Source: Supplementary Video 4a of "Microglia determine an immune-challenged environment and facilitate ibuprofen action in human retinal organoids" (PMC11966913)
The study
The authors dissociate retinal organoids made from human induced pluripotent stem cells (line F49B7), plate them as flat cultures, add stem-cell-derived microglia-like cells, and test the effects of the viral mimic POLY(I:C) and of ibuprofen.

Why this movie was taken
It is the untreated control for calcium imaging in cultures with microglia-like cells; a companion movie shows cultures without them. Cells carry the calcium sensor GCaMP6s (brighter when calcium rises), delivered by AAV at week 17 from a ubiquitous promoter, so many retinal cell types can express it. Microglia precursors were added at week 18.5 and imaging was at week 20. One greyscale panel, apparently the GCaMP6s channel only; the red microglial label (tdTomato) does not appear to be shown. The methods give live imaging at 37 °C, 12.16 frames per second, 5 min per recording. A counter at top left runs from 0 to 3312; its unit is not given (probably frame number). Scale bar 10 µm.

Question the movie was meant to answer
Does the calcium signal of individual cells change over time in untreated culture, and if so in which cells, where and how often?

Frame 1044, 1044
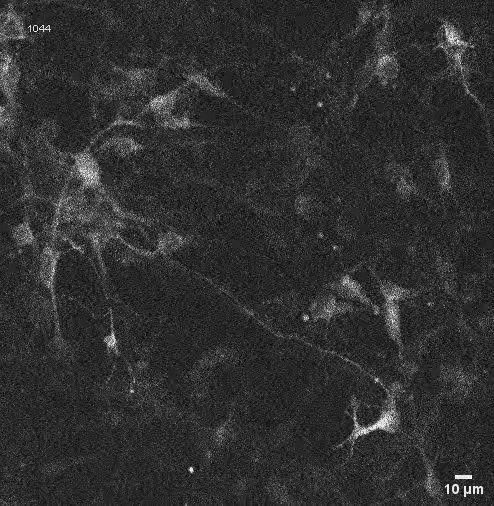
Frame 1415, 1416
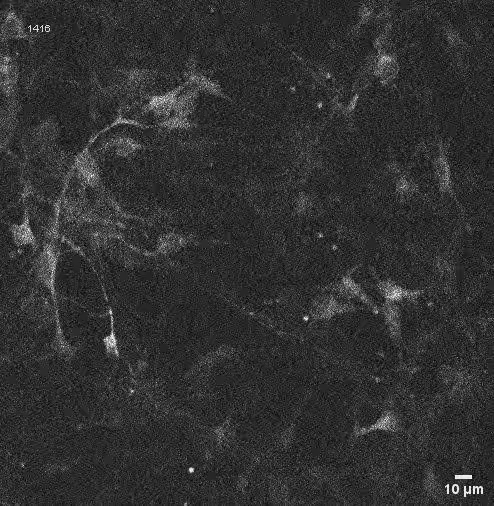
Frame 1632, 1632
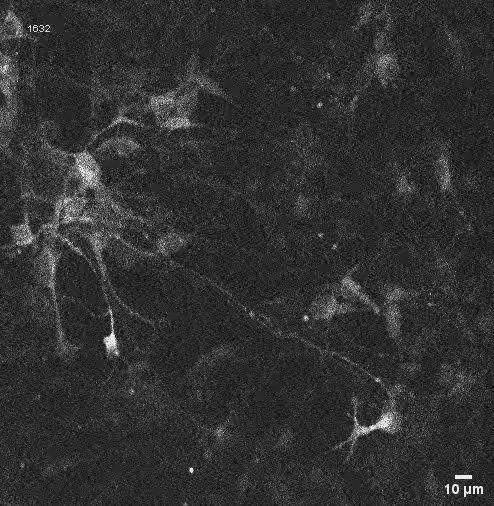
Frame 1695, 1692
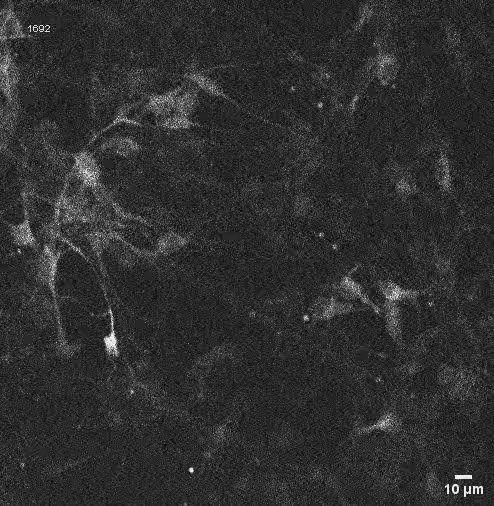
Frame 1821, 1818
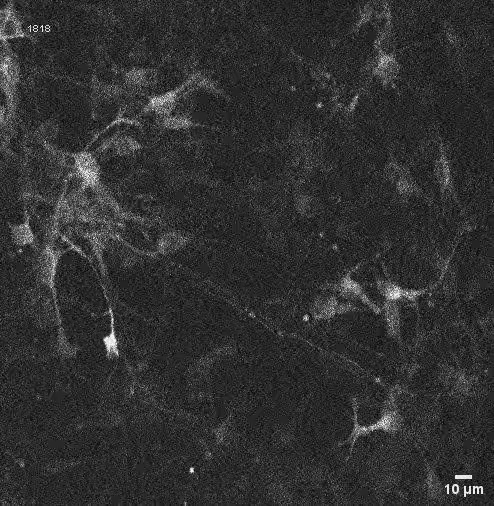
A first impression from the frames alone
One small cell roughly doubles its GCaMP6s signal over more than a minute and stays high, without transients. Seen: the soma is modest at the start, clearly brighter by 1416, among the brightest objects by about 1700-1900, and still bright at 3312, while its neighbours cycle every few seconds. Its ascending process brightens too. Known: sustained high calcium can come from maintained depolarisation, failing extrusion, store-operated entry or early injury; photoreceptors and other non-spiking retinal cells can also hold graded calcium levels. Inference: this is a switch to a new calcium set point in a single cell, unlike the burst-and-clear behaviour elsewhere. In a culture containing microglia it could be a stressed cell or a phagocytic target, but no microglia are visible. Local refocusing or cell rounding could mimic part of the rise.

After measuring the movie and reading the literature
One retinal cell's calcium climbs and stays high
In one recording of an untreated human retinal cell culture, a single small cell with no visible calcium flashes brightened more than twofold over about a minute and stayed bright to the end, which looks like a lasting rise in calcium whose cause, illness or a sustained active state, was not tested.

This is one cell in one movie. What it needs for a cause (depth, a reference dye, a death dye, a cell-type marker, the microglial channel) is missing, so only the brightening is established.

The first reader's observation holds. A small body below the largest cell group sits level for about a minute, climbs smoothly, and holds a plateau for the last two minutes. The body rises at least 2.3-fold with a 10-90% time of 71 s; unclipped parts rise 3.5- to 4.4-fold. In a census of 131 regions, six show a persistent rise; three are on this cell and three are dim and unexamined.

The cell does not flash before or after, and follows none of eleven other cells. That is not special: 61 of 131 regions show no detectable fast activity, many because they are dim.

Optics is the serious rival. The neighbouring process bows 1.6 µm, mostly after the climb begins, but the cell's own arch shifts from about 55-70 s, with or before onset. The body's edge sharpens and some debris drifts in brightness. In favour of calcium, the process keeps nearly the same width while its integrated signal triples, the left neighbour's does not rise, and fine structures nearby do not brighten. I leave optics about 15%.

My earlier suggestion that the rise starts in the processes did not survive. Midpoints were ordered from processes to body, but at a quarter of the rise the main process is no earlier than the body, and fine branches lead by only about 4-12 s in a region that is moving. The starting site is unresolved.

"A new calcium set point" describes the trace but is wider than the data: two minutes cannot separate a set point from a long transient. Failing calcium control is a known one-cell event, occasionally spontaneous, and untreated cultures here contain caspase-3-positive cells. Yet the cell keeps its shape, so a sustained depolarised state is almost as likely.

The companion movies do not settle it. None of four repeats it cleanly: 4b has slow risers without microglia but loses focus, and Videos 5-7 are joined clips.

The paper does not report it. Its calcium analysis took only cells with transients, and Figs 6, 7 and Supplementary 10 plot peaks and frequency. What remains new is the setting alone: a complete recording of such a climb in a human retinal organoid cell.

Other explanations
1. Maintained depolarisation or calcium plateau in a healthy non-spiking cell or terminal: about 35%. For: small body, no flashes before or after, level plateau, intact shape; GCaMP6s is present in recoverin+ and OTX2+ cells. Against: no marker; no similar bright cell in the field. 'New set point' cannot be told from a long transient, since only about 2 min of plateau is seen.
2. Refocusing, rounding or tissue movement: about 15%. For: arch moves from about 55-70 s, left process bows later, target centre shifts about 1-2 px, edge sharpness rises, FWHM area grows 103 to 205 px (clipping contributes). Against: stable process width with tripled integral; box-integrated light 2.8x; left process integral does not rise; unrelated neurite and debris next to it 0.56x and 0.77x. Not excluded without depth.
3. Sensor effect (pH, light, autofluorescence): about 6%. Against: one cell under uniform light. Not excluded.
4. Microglial contact as the trigger: about 4%; red channel not shown, untestable here.
5. Display rescaling, bleaching, splice: excluded as the cause.

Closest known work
Nearest: PMC9313431 (opened by passages), delayed calcium deregulation in glutamate-treated cortical neurons. Same: a stochastic, one-cell loss of calcium control; table notes also list one spontaneous and three reversible cases. Differs: mostly provoked, cortical. That spontaneous case removes most of the novelty of 'spontaneous'.
PMC11232372 (opened by passages): bright GCaMP6s-filled neurons in neonatal slices that do not join network activity and go with cell death. Differs: trauma; no account of the transition in the passages read.
PMC4547083 (opened by passages): dendrites and soma have similar calcium rises in excitotoxicity. Fits the weak process-versus-body difference here.
PMC9399774 (opened by passages): silent cortical neurons die more often, over days.
PMC8973397 (opened by passages): calcium rises in cut axons before fragmentation.
PMC7383236 (abstract only): raised synaptic calcium baseline in zebrafish UV cones.
Left as new: only the setting, a human retinal organoid cell with the whole climb recorded. None found there in two searches, which is a limited search.

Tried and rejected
Process-first spread: suggested by sigmoid midpoints, not upheld for the main process at 25% of rise; fine-branch lead small and motion-prone. Kymograph front: none clean, with a moving varicosity near (78,248). Arch as a focus test: width 5-9 px, unstable as it crosses a second bundle. Network entrainment: none. Replicates in 4b: confounded by focus loss. Steps in Videos 5-7: clip joins. Early/late hits under the counter: overlay text. Body size: near clipping. Lower-rootlet timing: unconstrained.

